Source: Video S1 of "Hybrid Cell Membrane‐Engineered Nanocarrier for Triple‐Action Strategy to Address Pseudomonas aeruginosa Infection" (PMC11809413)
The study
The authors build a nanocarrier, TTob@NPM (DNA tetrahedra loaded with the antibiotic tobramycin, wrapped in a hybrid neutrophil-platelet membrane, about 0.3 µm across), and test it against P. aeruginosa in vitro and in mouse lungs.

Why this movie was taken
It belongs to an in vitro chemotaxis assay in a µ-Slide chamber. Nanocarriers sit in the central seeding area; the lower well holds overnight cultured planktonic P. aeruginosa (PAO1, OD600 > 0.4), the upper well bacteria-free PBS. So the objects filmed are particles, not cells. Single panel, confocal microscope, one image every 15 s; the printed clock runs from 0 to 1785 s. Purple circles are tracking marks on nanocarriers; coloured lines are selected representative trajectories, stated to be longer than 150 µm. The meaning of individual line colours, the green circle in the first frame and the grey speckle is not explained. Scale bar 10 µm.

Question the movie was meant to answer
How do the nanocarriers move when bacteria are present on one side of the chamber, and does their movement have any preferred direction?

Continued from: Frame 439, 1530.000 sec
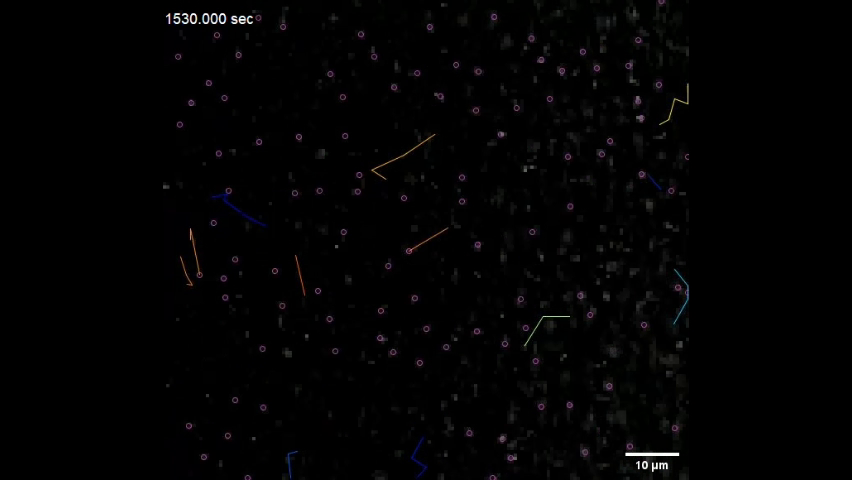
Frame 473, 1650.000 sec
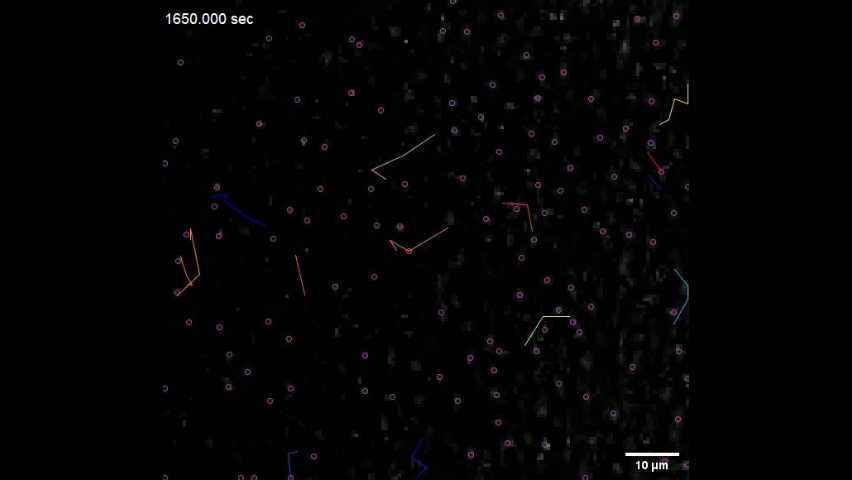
The carriers remain a freely mixing suspension, while the tracked ones again make erratic moves that end nearer the presumed bacterial well. The carrier that had reversed goes about 4 µm down and 4 µm sideways by 1545 s, then its path stops. The obliquely moving one first rises about 2 µm, then drops back by 1560 s, cancelling its vertical progress. A new path goes nearly 5 µm sideways, then 5 µm down by 1590 s; another descends about 3.5 µm after 1620 s. All these steps fit diffusion, and although all fourteen paths are net downward, drift, flow and selection remain inseparable.

The population gives no matching signal: about 121 are marked, against 103, with upper and lower halves rising similarly to roughly 64 and 57. Five detections lie exactly on the lower field limit, suggesting clipping rather than accumulation there.

A carrier now sits on the oblique path's bend, unmarked there at 1545–1620 s: probably a passer-by, though an intermittently detected stationary particle is possible.

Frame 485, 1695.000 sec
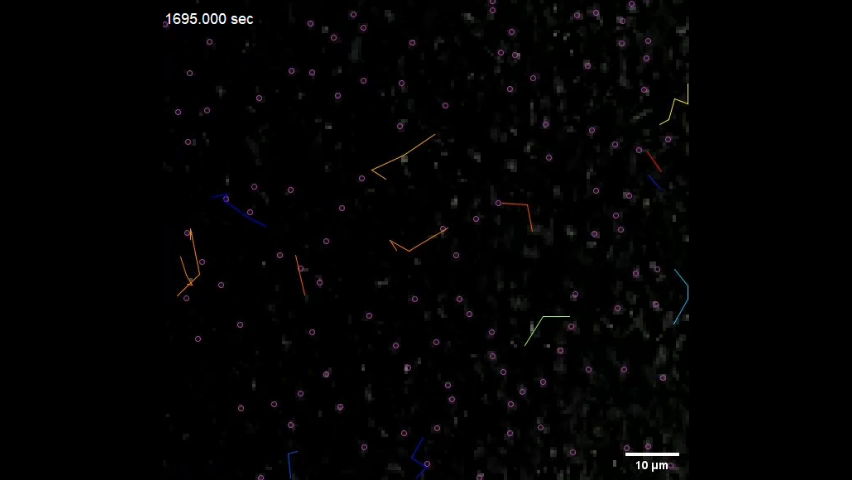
The carriers remain a freely mixing suspension, with no net gathering toward the presumed bacterial well over these 45 s. About 110 are marked against roughly 121, split about 56 upper to 54 lower, and none of the fourteen paths lengthens, so the evidence for direction is unchanged.

The exception is at the bend of the first oblique path on the sparse side, apparently the spot I flagged around 600–675 s and 1455–1515 s. A carrier is marked within about 1 µm of it at 1665, 1680 and 1695 s, while a free one should move several micrometres per image. Three consecutive recurrences at a repeatedly occupied spot favour a particle loosely held on the chamber surface and detected intermittently, though replacement remains possible. Such holding would probably be non-specific adhesion; no bacterium is identifiable there. By contrast, the carrier on the later oblique path's bend at 1650 s is gone, as expected for a passer-by.

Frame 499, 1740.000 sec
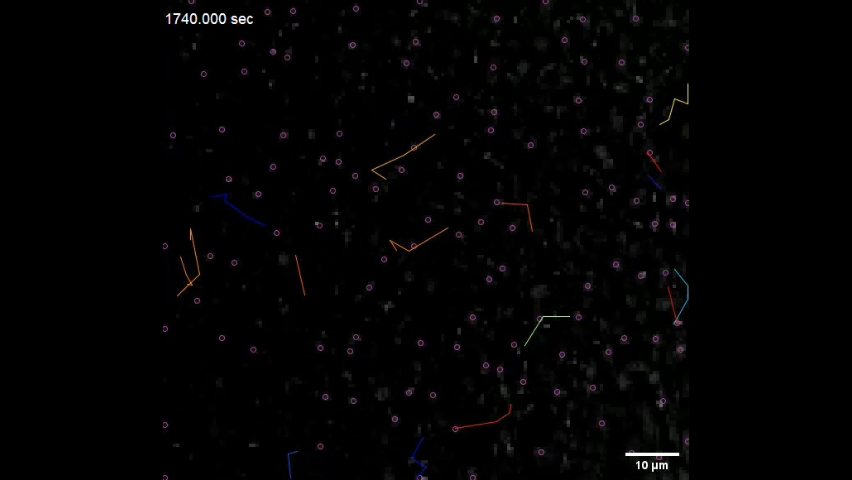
The carriers remain a freely mixing suspension, and two newly tracked ones again end nearer the presumed bacterial well, one of them mostly by moving sideways. It descends about 1.5 µm by 1710 s, then turns and ends 10 µm sideways and 4.6 µm lower by 1740 s. Its steps lengthen (about 1.5, 3 and 8 µm), but all fit diffusion, so this need not be acceleration up a gradient. The other drops about 7 µm in the last 15 s. All sixteen paths are now net downward, but the population does not follow: about 114 carriers are marked, roughly 61 upper and 53 lower.

At the first oblique path's bend, a carrier is still marked at 1710 s and about 1 µm away at 1725 s, then absent at 1740 s. Five close recurrences since 1665 s support brief, probably non-specific surface holding, with release or a missed detection at the end; replacement by other carriers is still possible.

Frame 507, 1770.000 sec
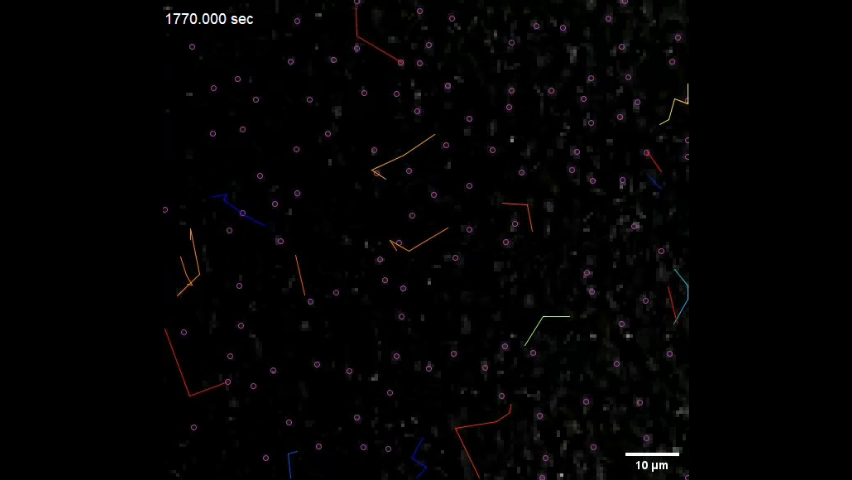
The carriers remain a freely mixing suspension, while the tracked ones take longer, erratic steps that again end nearer the presumed bacterial well. The carrier that ran sideways reverses its lateral course by 1755 s, dropping about 9 µm to the lower field limit. A new track falls about 12.5 µm by 1755 s, then goes 7 µm sideways and rises 2.5 µm. Another descends 5 µm, then turns obliquely for 9 µm. Steps of 9–13 µm are still within ordinary diffusion, and the sharp turns look like random kicks rather than steering. Because 13 µm exceeds the spacing between neighbours, identity swaps are likely; it also weakens my idea that tracking links only nearby detections.

All eighteen paths are net downward, but the population does not follow: about 115 carriers are marked, roughly 67 upper and 48 lower. A pair under 1 µm apart at 1755 s is gone from its place by 1770 s, so there is no sign of lasting aggregation.

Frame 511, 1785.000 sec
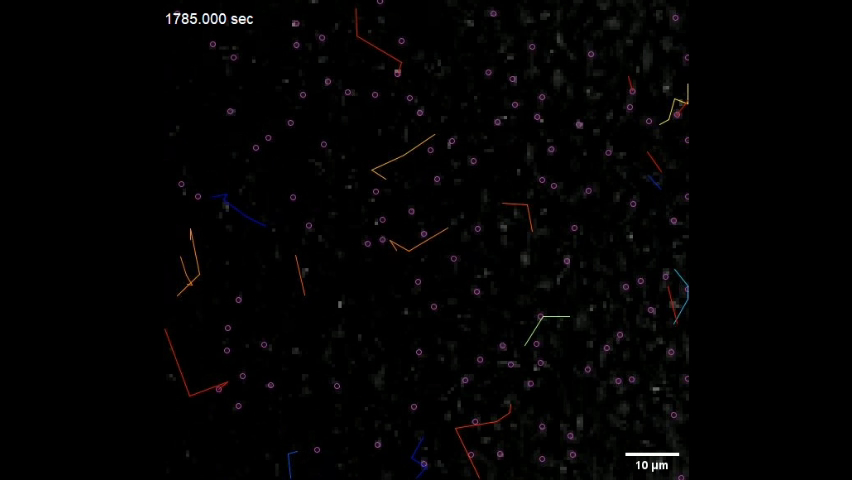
The population ends the movie dispersed, with no gathering toward the presumed bacterial well: about 108 carriers are marked, roughly 59 upper and 49 lower. Over the last five minutes the lower half held about 45% of the marks, slightly fewer than the 49% of the first five, the opposite of accumulation near bacteria.

The drawn paths make small steps downward. The one that had risen turns back, dropping about 1.4 µm; the oblique one descends about 2 µm, and two new ones go 2–3 µm down, one starting on the lateral limit where its position may be clipped. Steps this short are unusual for free diffusion and fit chance linking of neighbours 5 µm apart, though slowing at a surface is possible.

All twenty drawn paths are now net downward, but the unselected marks do not share this. Joined from image to image across the whole movie, they give as many upward as downward tracks, and scrambling the order of the images gives the same result. The downward preference therefore probably comes from how the paths were chosen. A slow drift could still be missed, because most carriers cannot be followed from one image to the next. No drawn path approaches the stated 150 µm.

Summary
Each nanocarrier has a drug-loaded DNA core and a neutrophil-platelet membrane coat. In other work such coats help particles bind bacteria (PMC9981803), but without a cytoskeleton or motor a particle this size should move by Brownian motion unless flow or solute gradients push it. Marked carriers rose from 77 at 0 s to about 120 around 600–750 s, then stayed mostly between 90 and 120. They remained dispersed, close pairs generally separated, and the share in the lower half stayed near 48%, if anything falling slightly. Almost no carrier can be recognised from one image to the next: marks lie no closer to those of the previous image than to those of images minutes apart. Beneath this turnover, several dozen spots in the speckle stay in place for many minutes, some throughout. Four selected paths had appeared by 225 s; more were added mainly after 945 s and especially after 1455 s, reaching twenty by the end. No bacteria, chemical gradient or drug release is visible, so recognition of *P. aeruginosa* is not observed.

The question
Partly, and without support for a preferred direction. All twenty drawn paths end nearer the presumed bacterial well (compare 600, 1530 and 1785 s), and the authors describe this as directed motion with tumbling phases. The unselected marks do not share it: joined from image to image within 10 µm, they give about 584 downward and 589 upward tracks, as they do when image order is scrambled. There is no build-up on the bacterial side (59 upper, 49 lower at 1785 s). The drawn preference therefore probably reflects selection among many possible links. A drift of about 0.3 µm/s in retained carriers should have been detected; a slower one, or one in carriers lost between images, could be missed. Chemotaxis is not established, and no path approaches 150 µm.

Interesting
1. Several dozen spots about 2 µm wide hold their place: of 71 strong ones in the first 15 minutes, 40 are still there in the second, against about 3 by chance, with no measurable shift toward the bacteria. They are probably carriers or small clusters stuck to a surface; debris or another fixed source is possible. High confidence that they are fixed, low in their identity. Test with a carrier-free chamber, passivated glass and uncoated cores.

2. One place, the bend of an early path, was marked in 25 of 120 images (chance about 4), most often after 1380 s. A carrier may have been held there and detected intermittently; other fixed spots behave alike. Moderate confidence. Test with faster imaging near the surface and longer exposure.

3. The sparse side filled in part: its share rose from about 41% of marks in the first two minutes to 45–49% later, without lasting equality (44 against 64 at 1785 s). Lateral spreading or changing detection could do this. Moderate confidence in the change, low in its cause. Test with inert beads, and for direction with all tracks, swapped wells and PBS in both wells.

